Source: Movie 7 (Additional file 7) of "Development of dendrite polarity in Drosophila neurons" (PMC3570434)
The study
The authors film growing microtubules in the dendrites of dendritic arborization (sensory) neurons in living Drosophila embryos and larvae, and ask how microtubules are oriented at different stages of dendrite development.

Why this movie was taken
It is the example for larvae 2 days after hatching, the oldest stage in the series. EB1-GFP (shown in grey) is expressed in neurons with elav-Gal4; the methods describe a temperature-sensitive shibire (shi ts1) background for older embryos and larvae. EB1-GFP binds the growing plus ends of microtubules, which appear as moving bright spots ("comets"). A comet moving away from the cell body marks a plus-end-out microtubule; one moving towards it marks a minus-end-out microtubule. Whole larva, mounted on a dried agarose pad under a coverslip; confocal, 60× objective. Single panel with dendrites of one neuron; the cell body ("CB") is at top right. Stars added by the authors mark example comets. The printed clock runs from 0 to 277 s over 164 frames, about 1.7 s apart. Scale not given.

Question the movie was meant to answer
In which direction or directions do EB1-GFP comets travel in the dendrites at this stage?

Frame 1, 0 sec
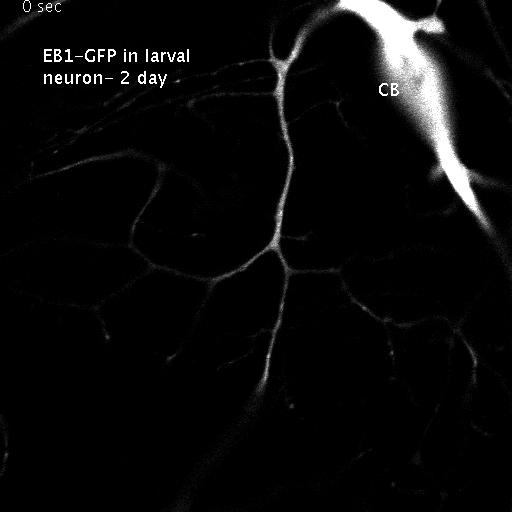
This sensory neuron has already built a branched dendrite arbor, and its microtubules must keep growing and shrinking to maintain and extend it. A thick process curves out of the cell body and becomes a main trunk, which divides at several branch points into progressively thinner dendrites. EB1-GFP binds the stabilizing cap at a growing plus end and leaves the older lattice behind, so each growing microtubule should carry a short moving comet. Most EB1-GFP, however, is probably unbound in the cytoplasm: it fills the thick cell body to saturation and outlines the trunk, hiding any comets in the soma, while the thinnest branches hold little of it.

Microtubule polarity matters because motors read it: kinesins mostly walk toward plus ends and dynein toward minus ends, so orientation shapes which cargo enters a dendrite and from which end. In other work, mature Drosophila dendrites have mostly minus-end-out microtubules, whereas axons are plus-end-out. If this arbor has matured that way, most comets should travel toward the cell body.

Small bright spots already sit along the trunk and in fine side branches, some near their visible ends. They could be growing plus ends or stationary accumulations of EB1-GFP; a single frame gives neither movement nor polarity.

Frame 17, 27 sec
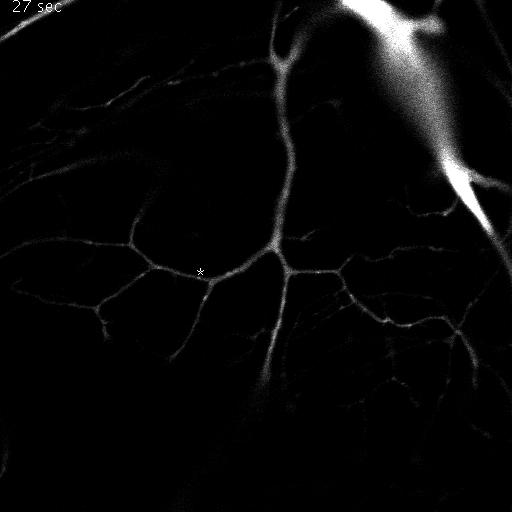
Microtubules in several dendrites are growing toward the cell body at the same time. In the main trunk, the EB1-GFP spot starred from 6 to 17 s moves up from just above the lower fork toward the soma. EB1 rides the growing plus end, so this microtubule is minus-end-out, the orientation known from other work in mature dendrites. Tubulin is probably being added at that tip, with a cap that EB1 recognizes trailing just behind it.

Unstarred comets do the same. One climbs the upper half of the trunk, one creeps along the dendrite left of the lower fork toward it, one runs along the right-hand dendrite toward the trunk, and one in the outer left dendrite approaches its first fork. All head inward, so the starred comet is not an isolated case.

By 27 s another spot is starred in a side dendrite, close to a branch point. The soma's dimming and the many newly visible fine branches reflect a refocus, not EB1-GFP loss or dendrite growth. That also qualifies my earlier remark: some thin branches looked poor in EB1-GFP partly because they were out of focus.

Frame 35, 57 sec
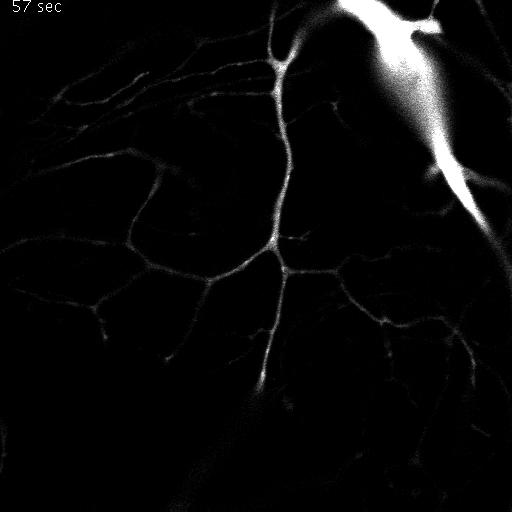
Microtubules throughout the arbor keep growing toward the cell body. The EB1-GFP comet starred from 27 to 53 s advances to the next branch point, reaches it by about 47 s and continues into the parent dendrite on the trunk side. This microtubule is therefore minus-end-out.

Unstarred comets run alongside it. One comes up the sister twig and reaches the same junction at about 53 s, two follow the right-hand dendrite inward, one crosses from it toward the trunk, and two climb the trunk's lower continuation, the leading one passing the fork just below the lower fork. Two more approach along the outer left dendrite. I see none turning outward.

At each junction the growing tip could have turned into the other branch, but the starred one takes the parent dendrite. In other work on Drosophila dendrites, kinesin-2 linked to plus ends through APC and EB1 guides tips toward the soma at branch points, preserving uniform polarity (PMC5940173); that may be happening here.

By 57 s refocusing sharpens the trunk and reveals more side branches, so their appearance is not growth.

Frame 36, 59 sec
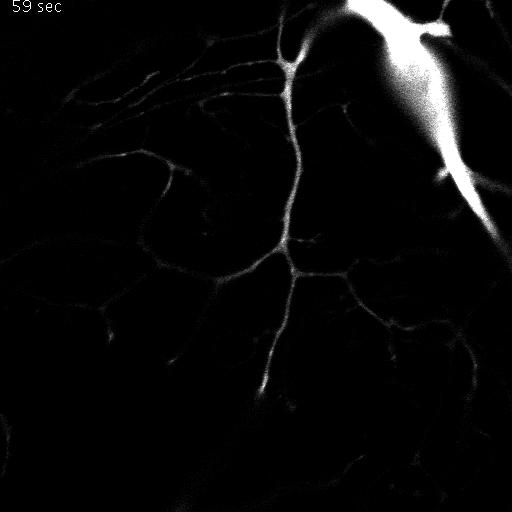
The larva itself moves here, carrying the neuron with it; 2 s is too short to read a microtubule run. The soma, trunk and side branches slide together toward the soma's side, keeping their branching pattern, while the fine dendrites lying below the soma shift only about a fifth as far. A brief body-wall muscle contraction is the likely cause, since these dendrites lie against the epidermis and follow its movement. The uneven shift could mean that the tissue sheared, or that it was moving while the image was being scanned.

Some branches left of the trunk fade while a neighbouring one sharpens, so the arbor probably also tilted through the focal plane; EB1-GFP need not have been lost or gained. The bright spots travel with their dendrites, so this displacement is not polymerization. Comet direction must be judged against nearby branch points, as it was for the inward comets seen so far.

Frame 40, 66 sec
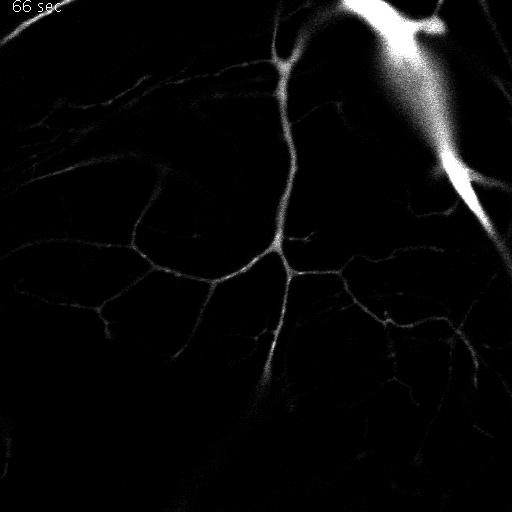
The body wall relaxes after the contraction, and microtubule growth carries on through the movement. Soma and trunk slide back, mostly between 61 and 63 s, and nearly stop by 66 s, leaving the arbor close to its earlier position.

Measured against the branch points, EB1-GFP comets are farther along in the same direction as before the jolt. Those in the dendrite left of the lower fork, the short segment beyond its outer fork, the segment right of the trunk and the trunk's lower continuation have all advanced toward the cell body. A brief stretch of the tissue therefore did not stop or reverse polymerization, and these remain minus-end-out microtubules.

The arbor also tilts in depth: dendrites on both sides of the lower fork sharpen while the upper side branches and soma blur. The extra twigs were almost certainly there already, since dendrites do not grow such lengths in seconds. The lowest dendrite continues as a blur beyond its sharp end, so that end marks where it leaves the focal plane, not its tip.

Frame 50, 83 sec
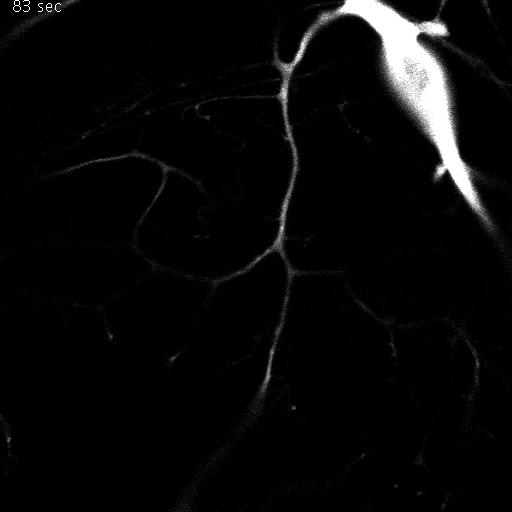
Microtubules keep growing inward while the focal plane drifts through the arbor. Between 66 and 83 s one EB1-GFP comet nears the outer left fork on its way to the trunk, two advance along the dendrite left of the lower fork, one reaches the fork just below it from the right-hand dendrite, and others climb the trunk's lower continuation. All are minus-end-out.

One comet in the upper left looks like an exception. In the curved upper dendrite it moves away from the trunk. That dendrite appears to be a hairpin whose nearer end is a free tip and whose far end joins another dendrite, so the comet may still be taking the route toward the soma; the wiring must be settled before calling it plus-end-out.

The soma sharpens from about 74 s, most between 79 and 83 s, so the side dendrites fading around the lower fork have left the focal plane rather than retracted. The new plane shows a dimmer oval in the soma, almost certainly the nucleus, where EB1-GFP is less concentrated, as expected for a protein that works on cytoplasmic microtubules.

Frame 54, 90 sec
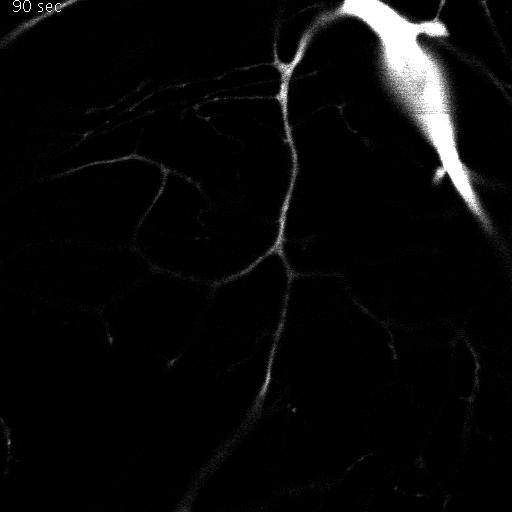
Microtubules can still be seen growing where dendrites stay in focus. In the fine upper-left dendrites, EB1-GFP spots advance toward the trunk between 83 and 90 s, and comets in the trunk's lower continuation creep on toward the lower fork, so both sets are minus-end-out. The trunk and lower branches fade until about 86 s and partly recover by 90 s, while the nucleus becomes less distinct. EB1-GFP would not redistribute across the whole neuron in seconds, so focus explains this.

The contrast with those moving spots is useful. The bright spots at the visible ends of two lower side twigs stay put for 7 s relative to the branches around them. They are therefore probably not growing plus ends but stationary EB1-GFP, either held in a swelling or lying where the twig turns in depth.

A fine dendrite between trunk and soma now appears to link back to the trunk. If so, its microtubules would reach the soma only through the trunk, and a minus-end-out comet there would first head away from the nearby cell body.

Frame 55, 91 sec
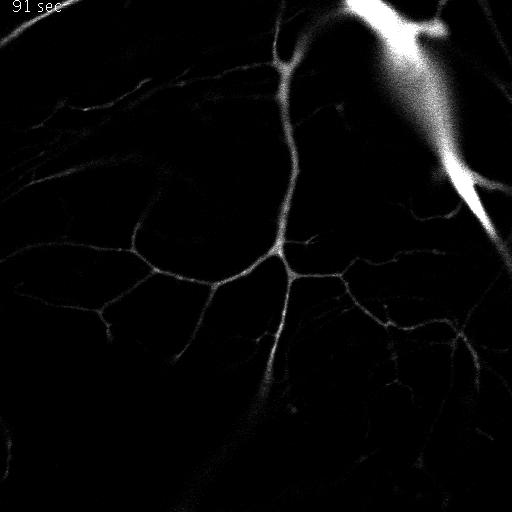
No microtubule run can be read in this interval. The arbor shifts abruptly in depth, probably from another small body-wall movement or a refocus. Within about 2 s, side dendrites on both sides of the lower fork sharpen along their length while the soma and upper-left branches blur. Known polymerization speeds, around 0.1 to 0.2 µm per second, could not build such lengths, so these branches already existed.

The new plane corrects my last note. The bright "ends" of the two lower twigs are now dim, and the twigs run continuously back to their branch points, so those spots were probably short stretches of dendrite crossing the focal plane, not EB1-GFP accumulations. It also supports the fork left of the trunk as a true link, because the stretch below the upper dendrite now sharpens where it joins the lower branch.

The soma's lower process now appears to bear fine branches, which suggests a second dendrite rather than an axon.

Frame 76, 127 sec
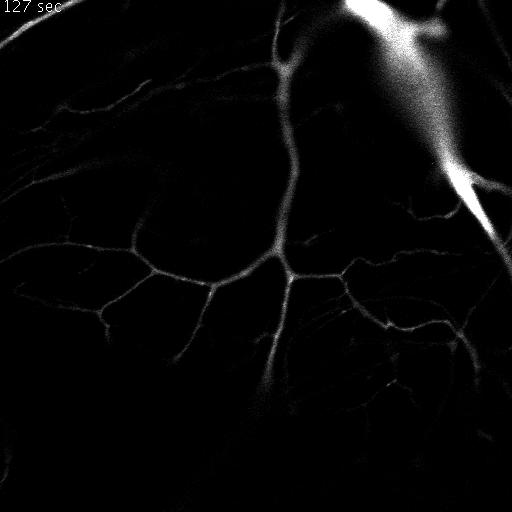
The arbor is a steady stream of microtubules growing toward the cell body. With the tissue nearly still from 91 to 127 s, about ten EB1-GFP comets can be followed at once, all inward. Two travel in file toward the first branch point left of the lower fork, two more run from there toward the trunk, and one comes up the twig that joins at that point. Others climb the trunk and its lower continuation, one follows the fine upper right-hand dendrite down to its fork, and one enters from the outer left dendrite. Each keeps its direction for tens of seconds, as continuous polymerization would, so these microtubules are minus-end-out.

A blurred spot in the arm curving down from the fork left of the trunk drifts the other way, toward that arm's end. If the arm is a twig of this arbor, it may hold a plus-end-out microtubule, but it is out of focus.

The scaffold itself is stable: trunk, forks and main side dendrites keep their positions and lengths. Growing microtubules are evidently maintaining these dendrites rather than extending them.

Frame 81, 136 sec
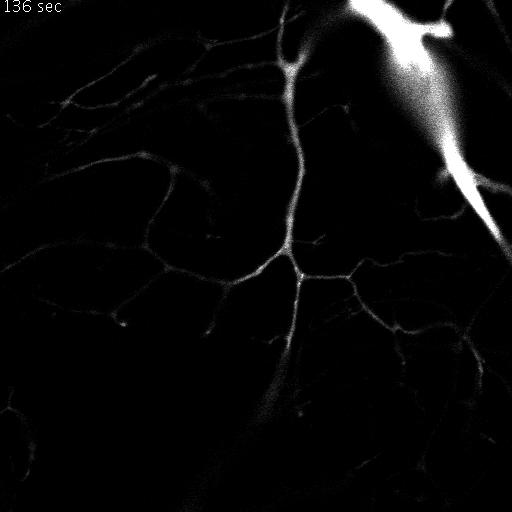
Microtubules go on growing inward as the body wall starts to move again. Until about 132 s, two EB1-GFP comets approach the first branch point left of the lower fork, the leading one almost reaching it, and the comet in the outer left dendrite nears its fork. A bright spot at the fork just below the lower fork is also a comet in transit: it has come up the trunk's lower continuation and is now passing the junction toward the trunk.

The arbor then tilts in depth and shifts sideways by 136 s. The trunk and upper-left dendrites sharpen, most abruptly between 130 and 132 s, and by 136 s the lower-left branches have dimmed. One lower-left twig seems to lose its outer stretch within seconds, and both twigs there now end in bright spots. That is much too fast for retraction, so they are probably leaving the focal plane, as I concluded for similar "ends" at 91 s.

The dendrite left of the trunk now runs continuously from the lower branch up to its fork, strengthening the case for a true link.

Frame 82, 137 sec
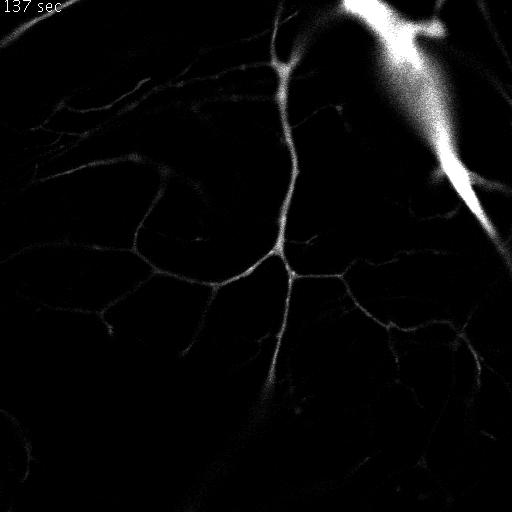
The body wall relaxes, carrying the neuron back toward where it lay before, and 2 s is too short to read a microtubule run. Soma and trunk slide the same way, but the dendrites left of the lower fork travel farther and those far to the right less. The branching pattern survives, so the tissue probably stretched or tilted slightly, bending the attached arbor without rearranging it.

The twig below the left dendrite now reaches well past its former bright "end", and the trunk's lower continuation is sharp for longer. Polymerization or branch growth could not add such lengths this fast. This supports my view that those ends at 136 s marked the focal plane, not true tips.

The EB1-GFP comet passing the fork below the lower fork is less distinct, but with focus changing this cannot show that the plus end stopped growing. A thick process also returns to view at the far upper left; it may belong to another neuron.

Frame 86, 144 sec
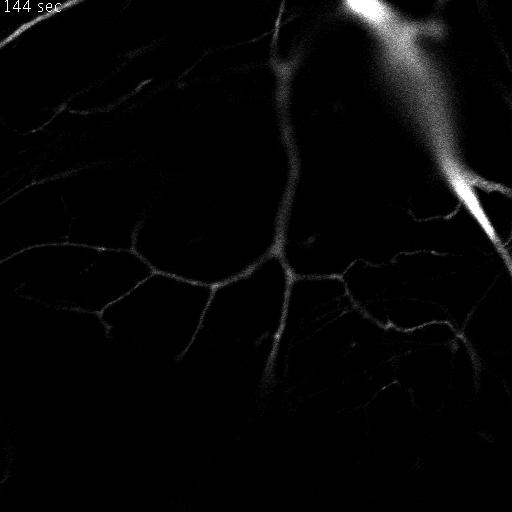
Microtubules keep growing inward while the arbor settles and tilts in depth. The bright EB1-GFP comet in the outer left dendrite moves steadily toward its fork from 137 to 144 s, and slower advances are visible in the segment right of the trunk and toward the first branch point left of the lower fork. These are minus-end-out microtubules.

Other bright spots behave differently. The one in the fine upper right dendrite keeps its place, so it is probably cytoplasmic EB1-GFP in a swelling or a paused tip. The one on the trunk's lower continuation, where a small side twig joins, shifts too little so far to tell whether it is growing.

The trunk and soma blur, mostly by 141 s, while the dendrite right of the lower fork and the soma's lower process sharpen, so the fading links left of the trunk and beside the soma need not mean retraction.

The soma's lower process now clearly forks, and a curved twig runs up to it, strengthening the case for a second dendrite.

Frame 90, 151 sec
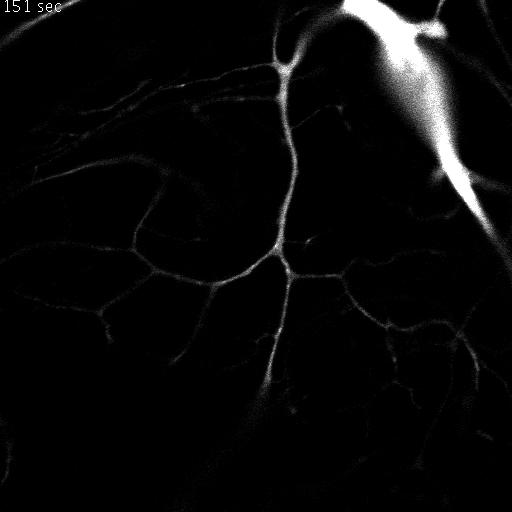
A microtubule in the trunk's lower continuation is now visibly growing. The EB1-GFP spot that sat where a small side twig joins has moved just past that junction toward the lower fork, which argues against a static pool of cytoplasm and makes it a minus-end-out plus end. Comets in the outer left dendrite, in the dendrite leading to the first branch point and in the segment right of the trunk also advance inward, although focus changes dim them.

Trunk and soma blur until 147 s, then sharpen by 151 s while the outer left dendrite, the branches right of the lower fork and the soma's curved twig fade. Branch points hardly move, so the tissue shifted in depth or was refocused; EB1-GFP was not gained or lost.

In this plane, fine upper-left dendrites meet the trunk near its upper fork, the twig between trunk and soma joins mid-trunk, and a short twig joins just above the lower fork. These twigs share the trunk as their route to the soma, so a minus-end-out comet in any of them should head for the trunk.

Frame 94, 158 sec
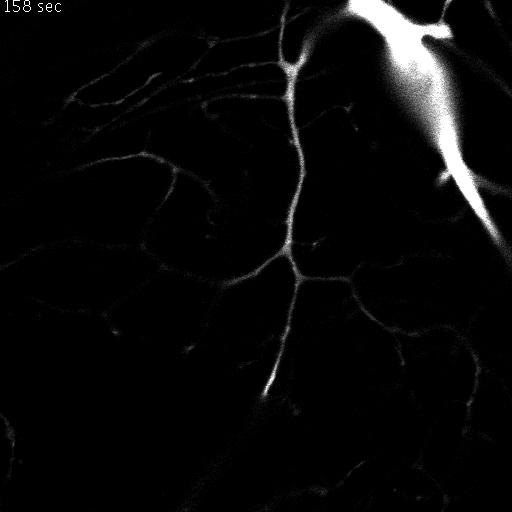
Inward microtubule growth stays readable until the body wall moves. From 151 to about 156 s, EB1-GFP comets advance toward the lower fork along the trunk's lower continuation and in the segment right of the trunk, and one moves up the trunk itself, away from the lower fork. The arbor then tilts and is carried sideways between 156 and 158 s. Upper-left dendrites sharpen while the link left of the trunk and the lower-left branches fade, too broadly and quickly for growth or retraction.

Two lower-left twigs show how motion can mimic polarity. Their bright ends jump toward their parent branches in the same frame as the shift, as minus-end-out comets would, but they jump together after staying nearly still, so the focal plane probably crossed each twig at a new point. The trunk's lower continuation brightens at its sharp end then, probably for the same reason. The spot at the bend of the twig between trunk and soma moves only with the tissue, so it gives no polarity.

The fork left of the trunk now shows a third arm curving downward, so direction must be read along the branch.

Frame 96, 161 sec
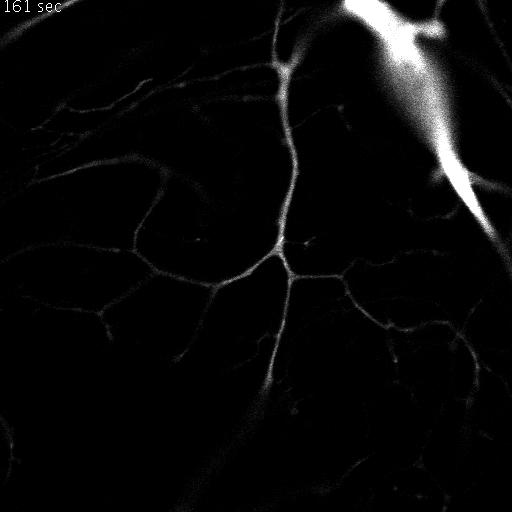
The body wall relaxes again, carrying the arbor back sideways and tilting it in depth within about 3 s. Soma, trunk and left dendrites return the same way. The link left of the trunk, both lower-left twigs and the bend of the outer right dendrite sharpen, while the fork's downward-curving arm and some upper-left dendrites blur.

This supports my doubt about the lower-left "ends" at 158 s: both twigs now run back to their parent branches, and their visible ends lie farther out and are dimmer. A growing plus end would not reverse so abruptly, so the focal plane is probably crossing each twig farther along. The bright end of the trunk's lower continuation had also faded by 159 s, again suggesting a focus effect.

An EB1-GFP spot just above the lower fork is the trunk comet I noted before the movement. It shifts only slightly in these 3 s, but it now lies farther up the trunk than it did before the jolt, so it is most likely a minus-end-out microtubule growing toward the soma.

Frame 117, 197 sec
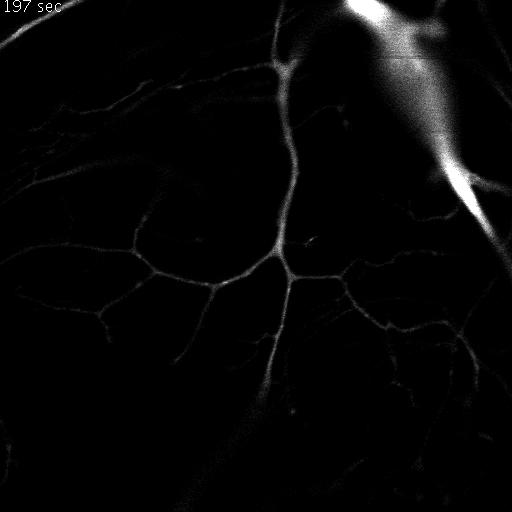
The tissue is steady again, and microtubules grow toward the cell body in nearly every dendrite in focus. From 161 to 197 s the comet in the outer left dendrite reaches its fork and continues on the trunk side. Others run inward along the left-hand link, the lower-left branch, the dendrite leading to the first branch point, and the stretch from there to the lower fork. On the right, comets approach the trunk along the right-hand segment and climb its lower continuation, and two advance up the trunk, including the one just above the lower fork. All are minus-end-out.

Far below the soma, comets in a fine dendrite climb toward the soma's lower process, so polarity there also fits a dendrite.

The scaffold stays stable: trunk, forks and both lower-left twigs keep their positions and lengths. The body wall is nearly still sideways, as intended if the shi ts1 background silences motor nerves by blocking synaptic vesicle recycling, although earlier shifts suggest that any paralysis was incomplete. Trunk and upper-left dendrites blur and return with focus, so nothing retracted.

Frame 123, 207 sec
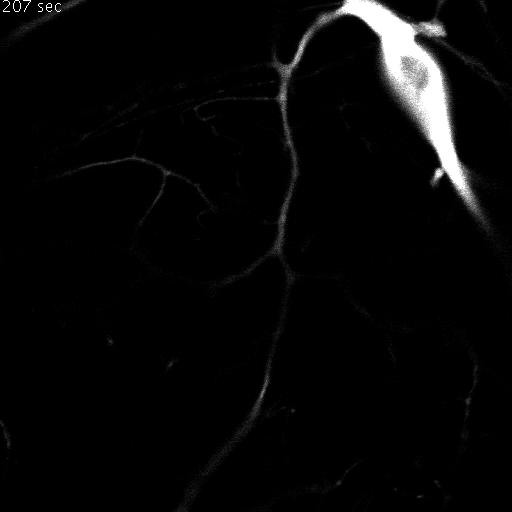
Several microtubules continue growing inward until the focal plane leaves them. From 197 to about 203 s, EB1-GFP comets advance down the left-hand link toward its lower fork, along the lower-left branch, past the outer left fork toward the trunk, along the dendrite left of the lower fork and up the trunk's lower continuation. The comet in the link first travels away from the trunk in straight-line terms, but along the branches this is the way to the soma, so it is minus-end-out. The spot in the short twig beside the fork shifts only slightly toward the trunk, too little to judge.

The focal plane passes through the neuron gradually until 205 s, then jumps by 207 s, while branch points barely move sideways. Soma, nucleus and the thick process to the trunk sharpen as the branches around the lower fork fade, so those branches lie at a different depth and have not retracted.

The trunk's lower continuation now runs well past its former end. In the upper left, a twig leaving the trunk just below its upper fork bends back sharply at its outer end.

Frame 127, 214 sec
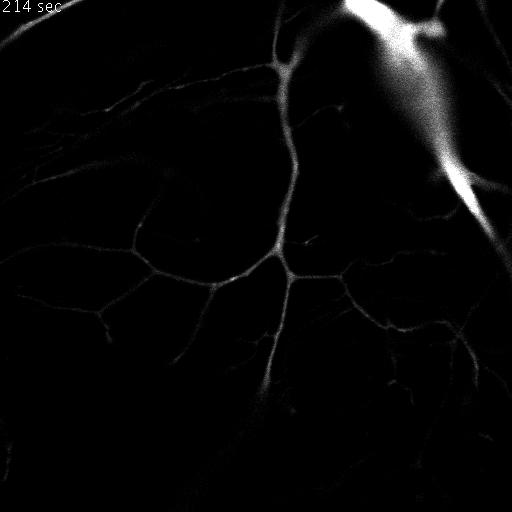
The same microtubules are still growing when their dendrites come back into focus. Compared with their places at about 203 s, the EB1-GFP comets in the left-hand link, in the dendrite approaching the lower fork and at the fork just below it are all farther along the route to the soma, and they shift a little more between 210 and 214 s. Their growth evidently continued while they were out of view. The spot in the short twig beside the fork has also left the twig's bend and moved toward the trunk, so it is a growing plus end rather than stationary EB1-GFP. The spot at the bend of the twig between trunk and soma does hold still.

The dendrites around the lower fork return as the soma and nucleus blur, most abruptly between 209 and 210 s, while branch points barely move. The arbor is therefore layered in depth. That fits other work in which sensory dendrites spread in a thin sheet against the epidermis.

At 210 s the left-hand link is briefly visible from its upper fork down to the lower-left dendrite, the best support so far for continuous wiring.

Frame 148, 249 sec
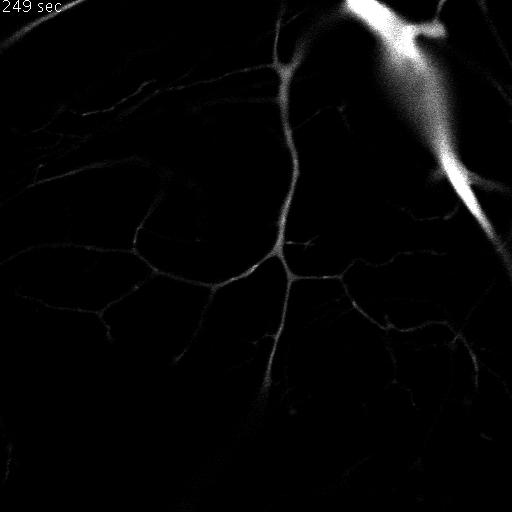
Microtubules grow inward through this whole interval. The EB1-GFP comet in the dendrite left of the lower fork runs steadily from 214 to 249 s and is now well over halfway to that fork, with a second comet behind it. The comet in the short twig beside the fork moves from near the twig's bend almost to the trunk, the one in the link nears its lower fork, and comets in the right-hand dendrites and the trunk also advance toward the soma. All are minus-end-out.

Two upper-left runs go away from the trunk. One follows the hairpin dendrite from its free tip toward its junction, probably still the route to the soma. The other, from about 230 s, moves outward in the arm curving down from the fork left of the trunk. If that arm belongs to this arbor, it holds a plus-end-out microtubule.

The body wall moves and relaxes again between 236 and 240 s. Trunk and soma blur until 226 s, and the lower-left branches fade around 237 s and recover by 244 s, so focus and movement explain these changes, not retraction.

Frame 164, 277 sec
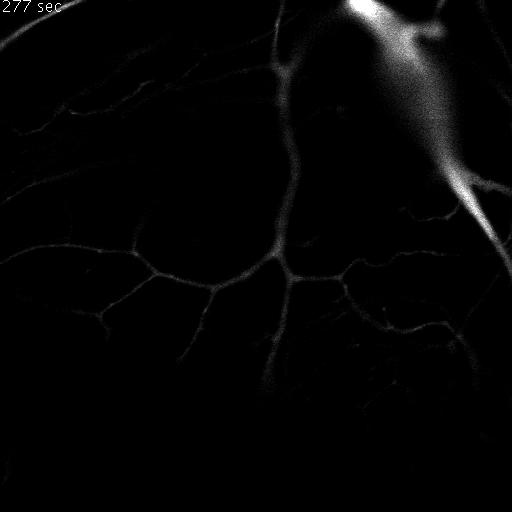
The arbor ends the movie with its scaffold intact and its microtubules still growing inward. The comet left of the lower fork gets closer to that fork by 268 s, with another following it. From the right-hand dendrite, one EB1-GFP comet crosses to the fork just below the lower fork, another reaches the right-hand branch point, and others move up the trunk, the lower-left branch and the twig below the left dendrite. The comet in the short twig reaches the trunk by about 252 s.

Focus passes into the soma by 258 s, returns by 268 s, then moves abruptly the other way by 271 s. The trunk and short twig therefore blur without retracting, while the soma's lower process and its side branch sharpen, strengthening the case for a second dendrite.

Nearly every comet I could follow in the movie moved toward the cell body, matching the minus-end-out pattern known from other work. The best candidates for the opposite polarity are two runs in the arm curving down from the fork left of the trunk, the second lasting until about 267 s.

